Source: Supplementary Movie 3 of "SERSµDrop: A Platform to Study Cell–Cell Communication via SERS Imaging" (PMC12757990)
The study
The authors enclose human MCF-7 breast cancer cells and human dermal fibroblasts together in microfluidic water-in-oil droplets, to follow communication between the cells by Raman imaging of gold nanoparticle tags over days.

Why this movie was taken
It is part of the work on storage conditions for the droplets. Droplets about 120 µm across when made, some containing cells, sit in a PDMS (silicone) trapping reservoir at 37°C. The reservoir is in a petri dish without a lid, covered by PBS. The oil is FC-40 with 3% Pico-Surf surfactant; the droplets hold culture medium with 5% Matrigel. The movie caption does not say which cell type(s) were loaded. Single greyscale view, with no colour marker described. The text does not name the dark round objects in regular rows. Two frames per hour were captured for 72 h; there is no printed clock or scale bar. The "clideo.com" text is a video-editor watermark.

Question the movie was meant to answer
How do the droplets and their contents behave over time under this storage condition?

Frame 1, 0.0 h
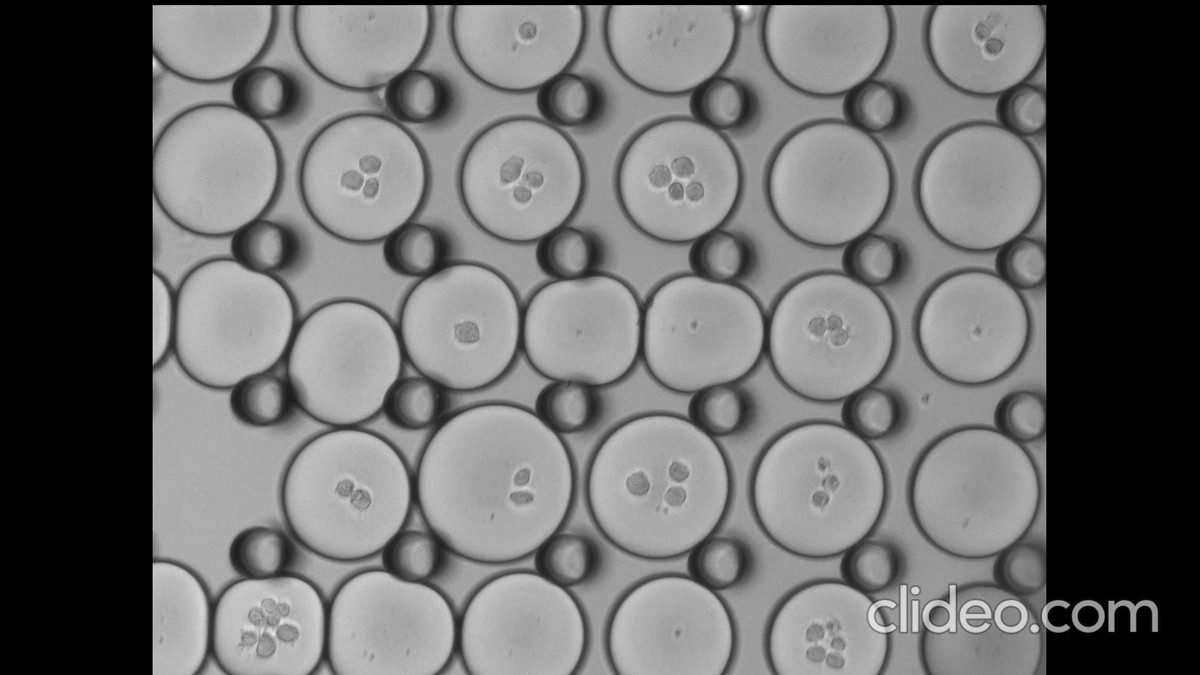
Each droplet is a sealed culture chamber of just under a nanolitre, in which a few human cells live on the medium enclosed with them. Pico-Surf coats the water-oil interface and resists fusion, while FC-40 and PDMS generally let oxygen and CO2 through but keep most nutrients and secreted proteins inside, so signals can build up between neighbours. Water can also creep slowly through oil and PDMS, driven by evaporation and osmotic differences. The PBS layer should limit drying, but without a lid it can evaporate and become saltier. The next 72 h therefore test whether droplets keep their volume and identity, and whether their cells survive.

At the start the compartments are intact and taut, mostly round and flattened only where they press on neighbours or on the regularly spaced objects, probably PDMS posts. Loading looks random: many droplets are empty or hold only specks, others carry one to about seven cells. The cells are mostly rounded, as expected in suspension with little to grip, and many sit in loose groups near the droplet centre, probably gathered by settling into the curved floor. Contact alone does not show adhesion, and shape cannot tell MCF-7 from fibroblast or prove viability.

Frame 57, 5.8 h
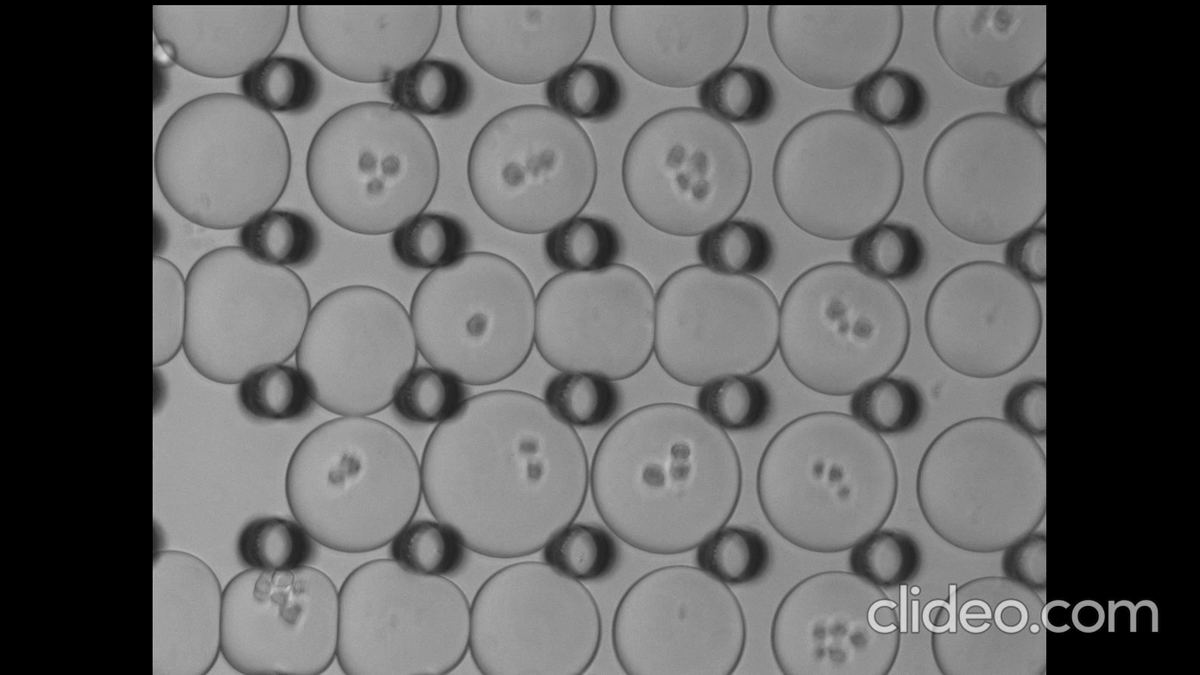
The droplets stay separate through the first six hours, while the cells inside keep rearranging without spreading or clearly dividing. In one droplet, three separated cells close into a touching group by about 2 h. The four-cell group in another changes from a loose cluster to a column and then a slanted arrangement. Settling down the curved floor probably brings cells together; small flows or cell-generated shape changes could then shift them, since 5% Matrigel is probably too dilute to form a firm gel. Such easy reshuffling argues against compact, mature cell-cell adhesion, though weak contacts remain possible.

The crowded droplet behaves differently: after about 3 h, its cells shift from the centre toward the side pressed against a post, perhaps carried by flow along the interface.

Droplets do not shrink. They appear slightly wider, mostly within 2 h, but a focus change makes real swelling uncertain. It also blurs the cells, so their darker look says nothing about viability.

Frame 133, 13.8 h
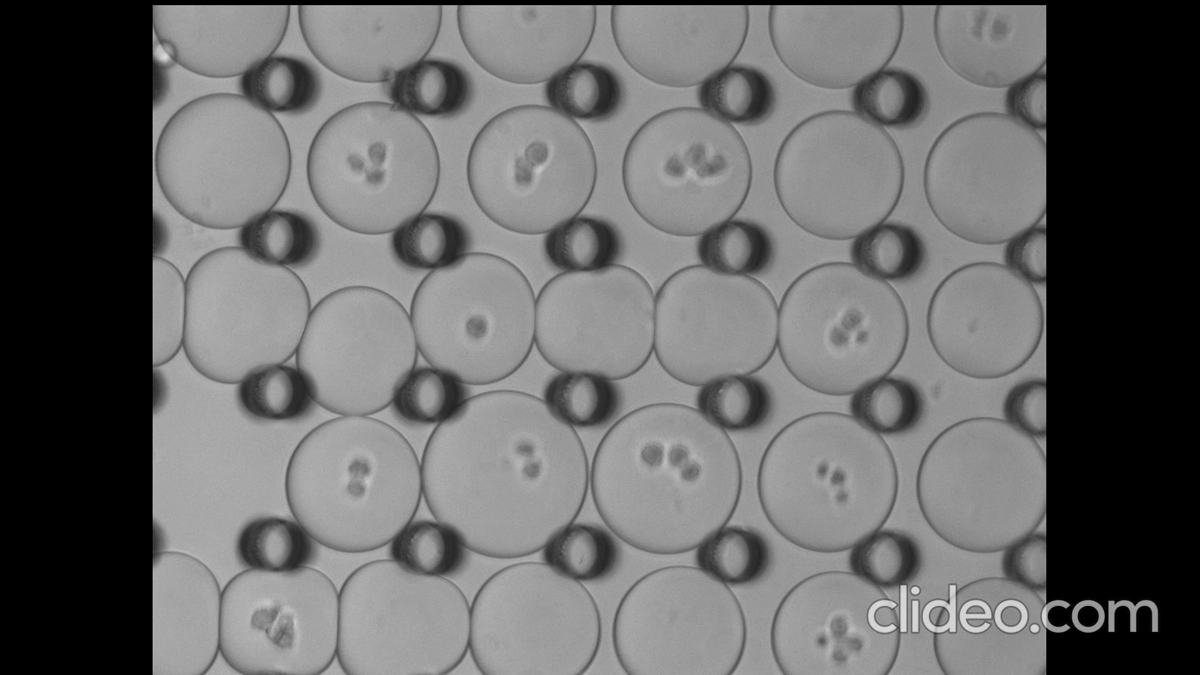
The droplets hold their volume and stay separate through about 14 h, so evaporation, water exchange and fusion have had no visible effect. Inside, cells increasingly move as groups. In the crowded droplet, the cells leave the post-side interface between about 7 and 8.5 h and gather into a compact clump that lasts to the end of the interval, so their earlier shift to the side was temporary. Elsewhere, a triplet opens into a row by about 10 h and then bends, while another swings toward one side and returns as a tighter cluster.

This persistent contact during turning makes weak adhesion more plausible, perhaps through cadherins, although the curved floor could also hold cells together. Neighbouring droplets behave differently: one trio of small, dark cells barely rearranges. A single shared flow therefore explains little; cell-generated shape changes or local flows are likelier. The quiet trio may be less active, but viability is untested. No division is clear, and cells do not spread.

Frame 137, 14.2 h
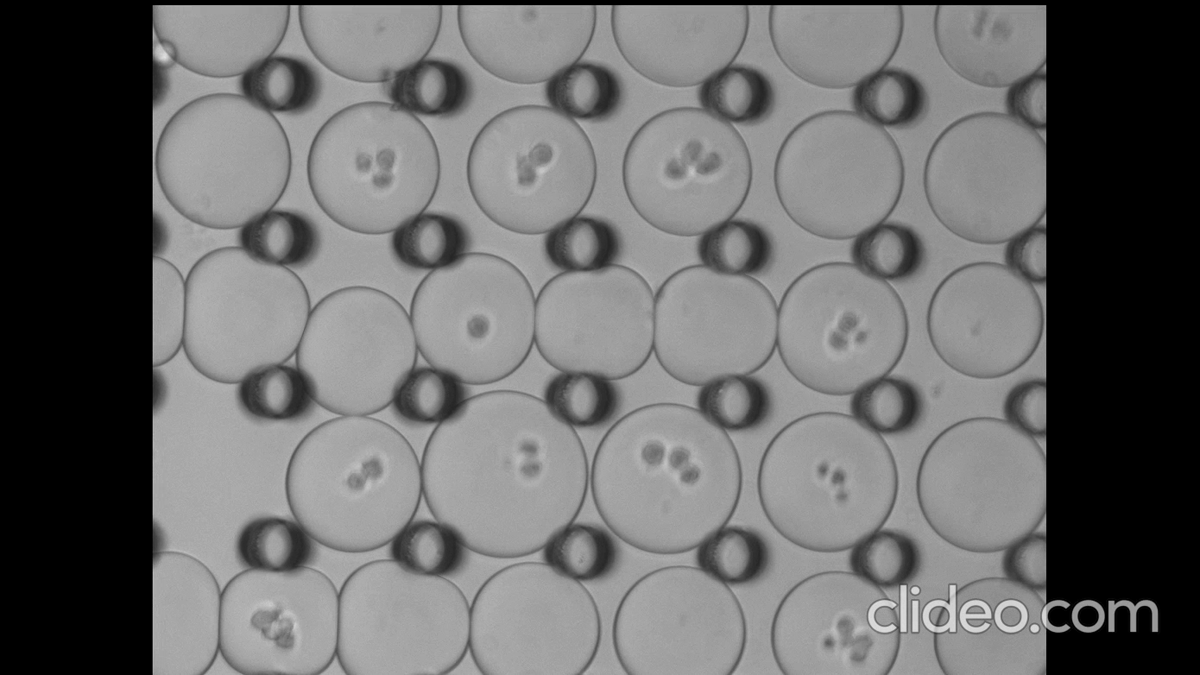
The cells keep turning as linked groups while their droplets hold size and position. Beside the vacant trap, a pair swings by roughly 45° without separating, and in the crowded droplet the two-lobed clump repacks into a more continuous, knobbly mass instead of dispersing. Contact that survives turning fits weak adhesion, but the curved floor could still be holding the cells together.

Several groups, including a trio and the pair, also drift the same way by less than a cell width. Others nearby, such as the small dark trio and the three-cell row, hardly move. A shared disturbance may therefore contribute, perhaps slight flow or tilt, but how freely each group moves must differ, through local flow, Matrigel drag or cell activity. The change appears as a single jump between images, so its path and speed are unresolved. The cells neither spread nor clearly divide.

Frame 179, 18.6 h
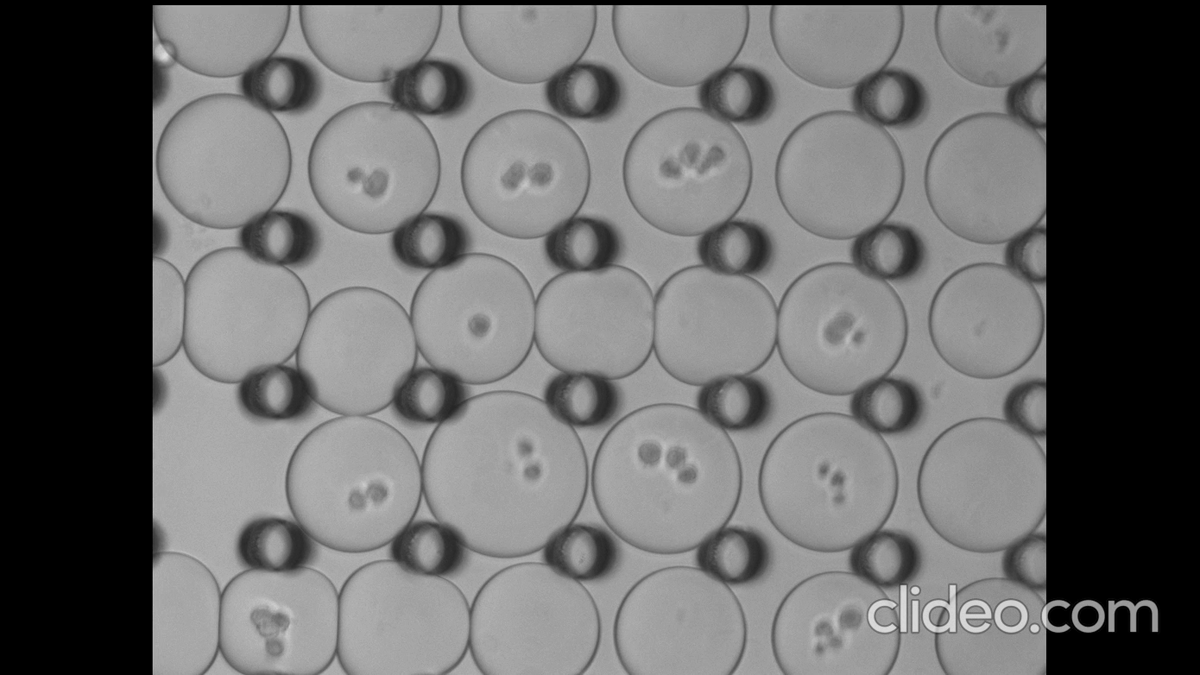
The groups now behave as loose, reversible contacts: some tighten while others open, and the droplets hold their size. In the leftmost trio, two cells close into one broad profile by about 17.8 h, with the smaller third beside it to the end; a trio further along the rows also shows two larger cells merging in outline. Compaction through adhesion would fit, but cells stacked in depth would look the same, and cell fusion is not shown. Conversely, the crowded clump stretches and by 18.6 h holds one cell out on its edge, so its compact form was not permanent. The pair in the largest droplet gaps, closes and gaps again.

The lone cell barely moves while nearby groups repeatedly reorient. That weakens the idea of a shared flow and favours cells pushing or pulling on partners, though a round, centred cell could spin unseen. The small dark trio stays quiet, and I see no clear division.

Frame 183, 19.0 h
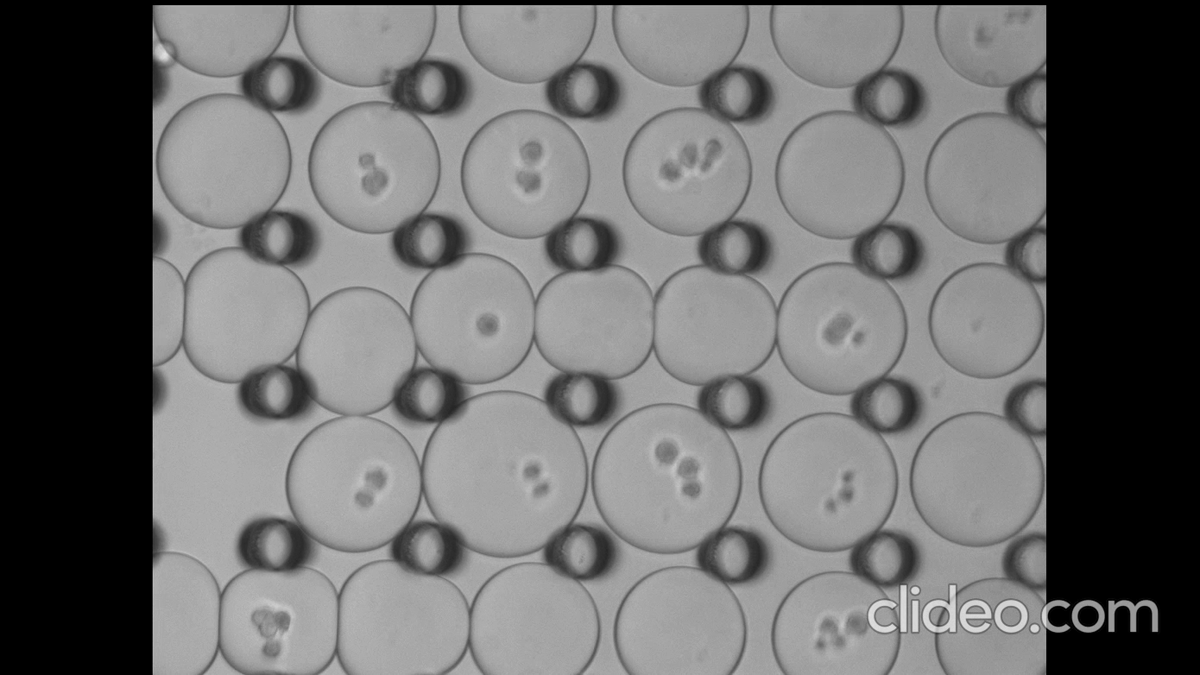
Most groups reorient within a single imaging step, largely without coming apart, and this time some droplets move too. The two-lobed group beside the leftmost trio turns by about a quarter circle, the pair next to the vacant trap tilts by about 40°, and the three-cell row swings the opposite way. Staying together while turning again fits weak adhesion, with the curved floor as the alternative.

The small dark trio, earlier called quiet, now bends and rearranges, the lone cell shifts by roughly half its width, and the pair in the largest droplet jumps about one cell width although its droplet stays put. Meanwhile an empty droplet at the edge and one in the top row slide slightly. Together these suggest a disturbance, perhaps oil flow or a nudge, so I gave a shared cause too little weight at 18.6 h. It cannot explain everything: turning directions differ, and the trio with the merged outline and the crowded clump barely respond, so local flow or cell activity probably matters too. I see no swelling, droplet fusion or clear division.

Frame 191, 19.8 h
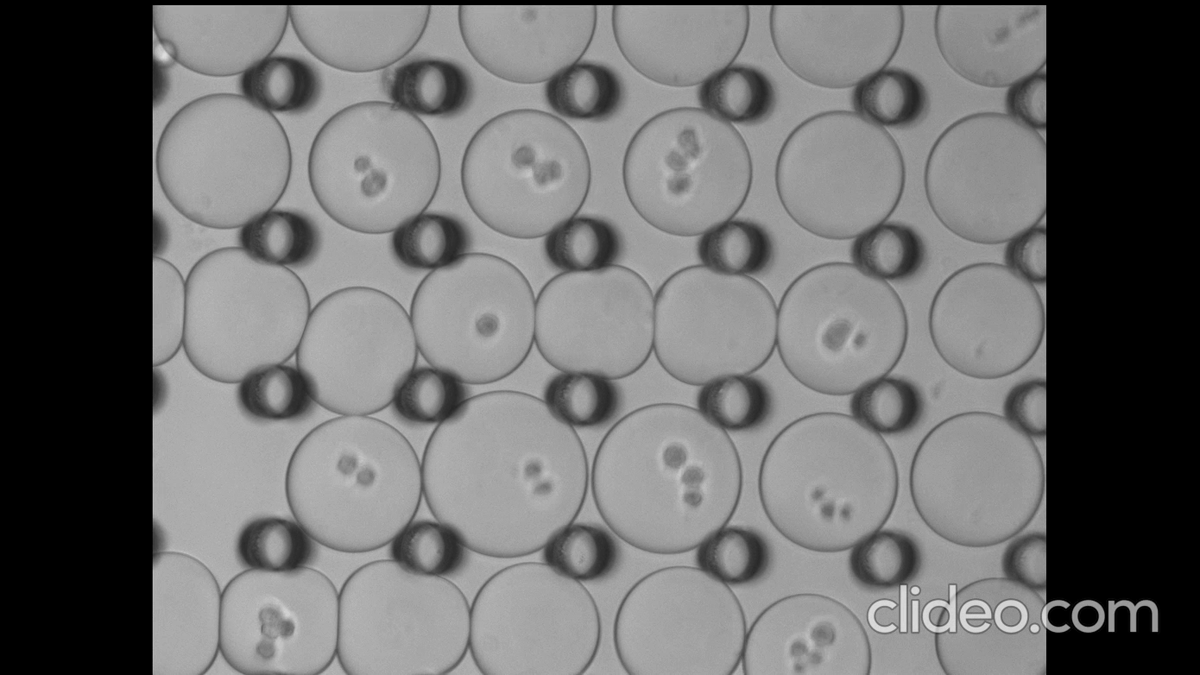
Surfactant-coated droplets can move without losing their contents: in the bottom row, a four-cell droplet slides by over a quarter of its width toward its empty neighbour, keeping its size and cells, and an empty droplet in the top row also slides. This fits another local oil-flow disturbance on interfaces that still resist fusion, so droplet identity holds even where position does not.

In the same single step, the pair beside the vacant trap swings by nearly a right angle and crosses about one cell width, the three-cell row turns almost upright, and the small dark trio re-bends, all without scattering. The lone cell and the largest droplet's pair barely move. Confinement by neighbouring droplets is a poor explanation, because that same pair jumped at 19.0 h in the same packing, and the leftmost trio, in an uncrowded droplet, also hardly turns now. Local flow or cell activity must differ between droplets.

As the two-lobed group turns, its broad lobe resolves into two overlapping cells, restoring the three cells this droplet held at the start. The cells had therefore stacked in depth rather than fused, and nothing calls for a division.

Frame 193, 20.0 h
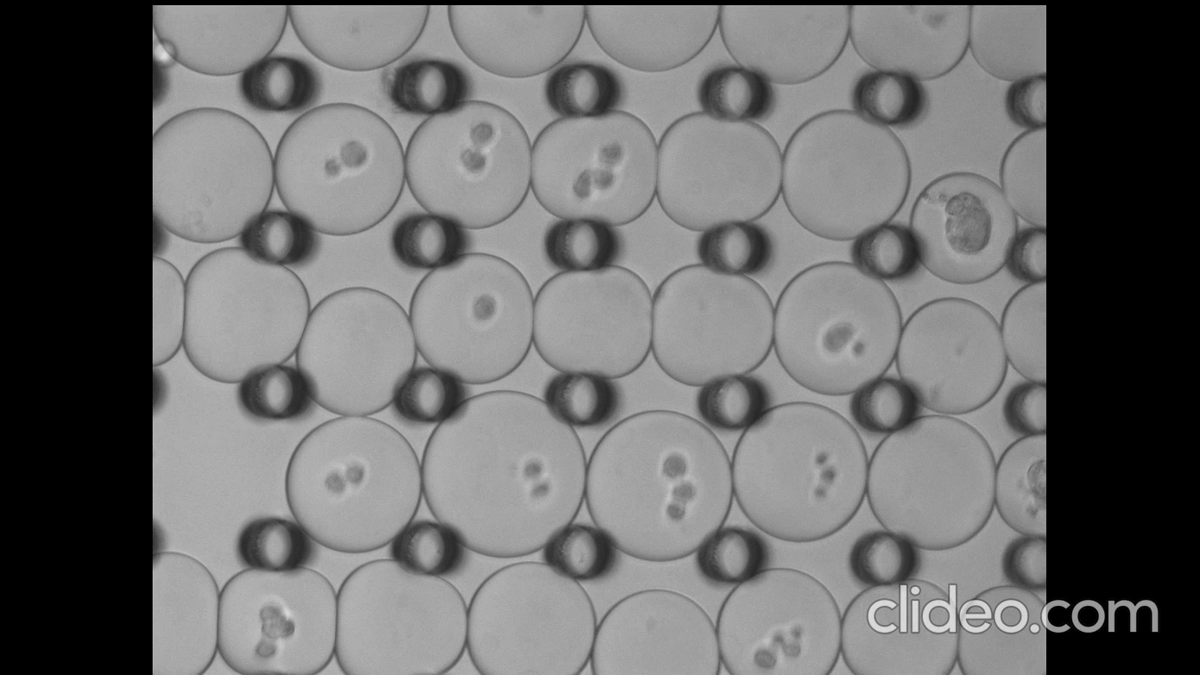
A strong disturbance, probably oil flow or tilt, now drives droplets along the rows toward the vacant trap, all within one imaging step. In the row of the leftmost trio and the two-lobed group, displacement grows from about a tenth of a droplet width at the far end to slightly more than a full width nearest the incoming side, so gaps close. The surfactant-coated interfaces flatten on contact without fusing. Where droplets were already touching they barely shift: the pair's droplet and the largest one stay put, and movement in their row reaches only about a third of a width.

Cell groups ride along intact while reorienting: the leftmost trio, the two-lobed group and the small dark trio all turn. The pair beside the vacant trap also swings, though its droplet stays put, so internal flow, rolling in place or cell activity can turn cells too.

A smaller droplet arrives carrying a lobed mass several cells wide, with small particles near its interface. This is probably an adherent multicellular aggregate, but its history is unseen, so neither proliferation nor droplet shrinkage can be inferred. Newcomers mean trap position no longer identifies a culture.

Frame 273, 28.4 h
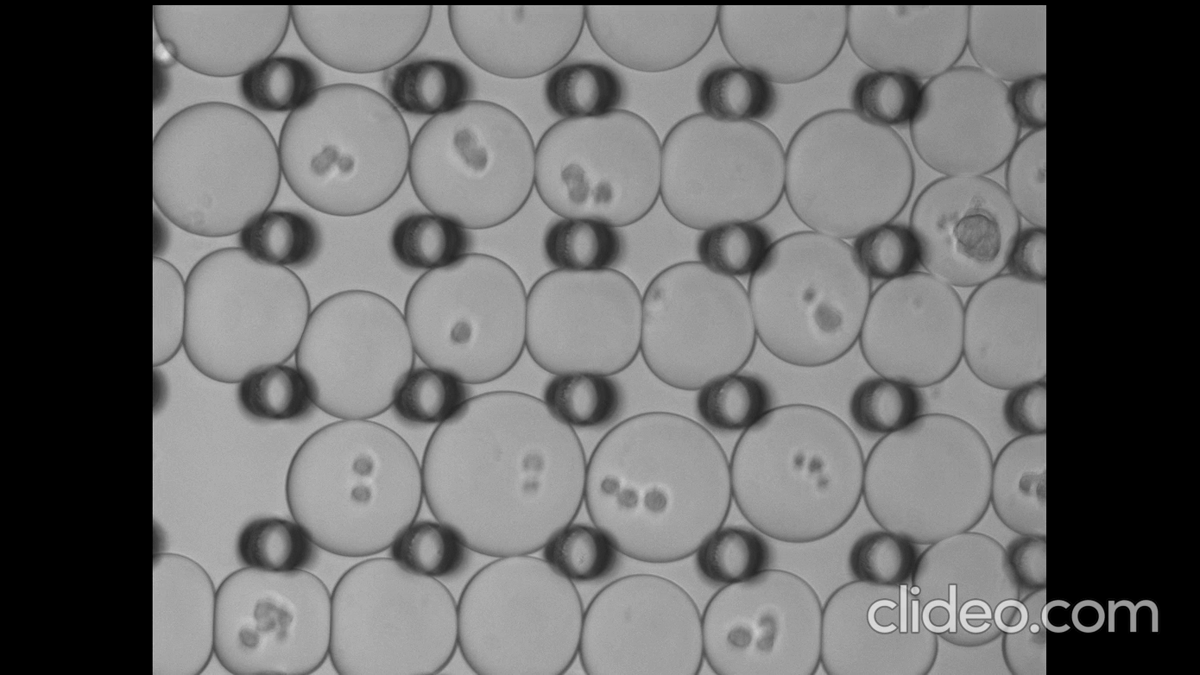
The cells in these droplets form reversible contacts rather than fusing. In the trio with the merged outline, the broad profile opens into two cells by 21.7 h and stays open until about 25.0 h. It closes again by 25.6 h and remains broad, so the cells were probably stacking in depth or compacting. The leftmost trio likewise shows separate lobes again.

The newcomer's aggregate tumbles mostly as one body while particles shift around it, supporting firmer cohesion than in the small groups. Its profile becomes shorter and rounder by 27 h, through compaction or an end-on view.

Incoming droplets fill the gaps without fusing until about 24 h, after which packing is nearly stable. Yet the pair beside the vacant trap keeps swinging and the three-cell row keeps bending, while the small dark trio holds its arrangement. Droplet sliding therefore cannot explain all the turning; cell activity or residual internal flow probably adds to it. Resident outlines stay within about 5% of their earlier area, so I see no sustained swelling or shrinkage, and no clear division.

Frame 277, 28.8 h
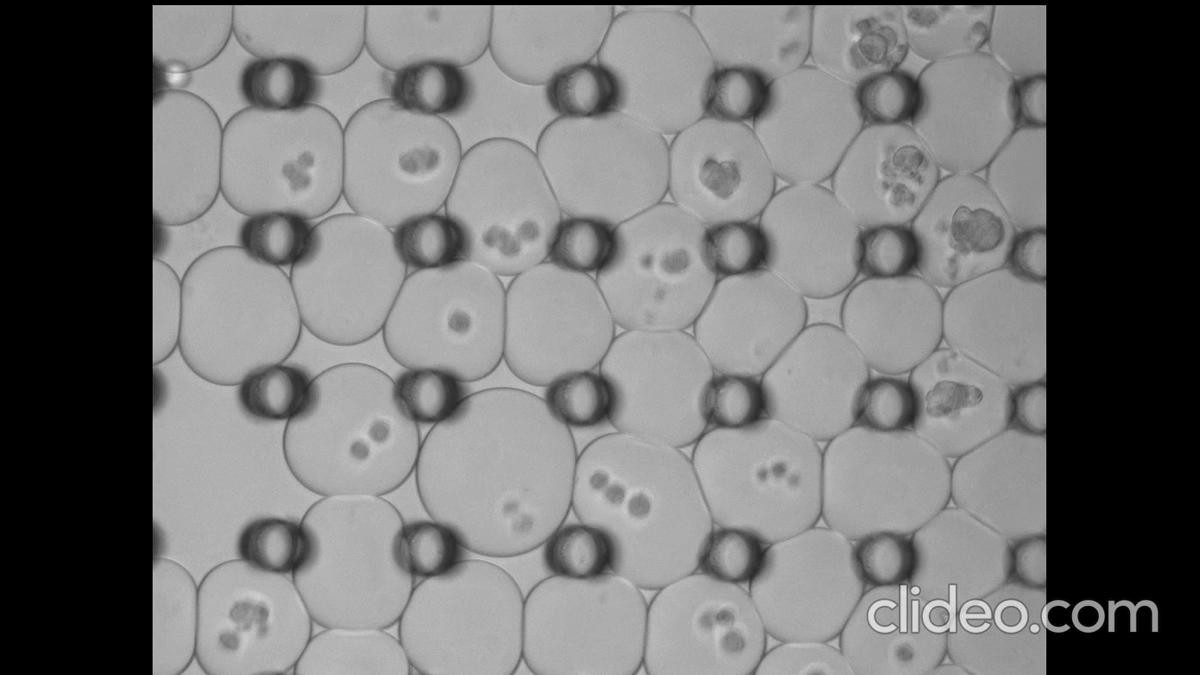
A second, stronger inrush, probably oil flow or tilt, packs the reservoir within a single imaging step. Resident droplets shift further the closer they lie to the incoming side, and neighbours press into polygons, as in a foam. Even so, the surfactant films hold and I see no fusion. The pair's droplet is pushed sideways out of line, and an empty one wedges in beside it.

Resident cell groups survive the ride: the three-cell row tilts, the small dark trio arches and the leftmost trio turns, all without scattering.

Several compartments now carry lobed, multicellular masses, some with loose cells or debris alongside. The largest of these, at the incoming side, is probably the first newcomer's aggregate, because its size and attendant particles match; the smaller lobed mass farther along is too small. Cells here can form large clusters, through growth or heavier loading, but that history is unseen. Many newcomers, empty ones included, are smaller than the residents, so cell metabolism alone is unlikely to explain size; uneven water loss or original size variation could. Resident droplets show no clear shrinkage.

Two faint specks beside the trio with the merged outline stay put as droplets pass, so they are probably on the device, not new cells.

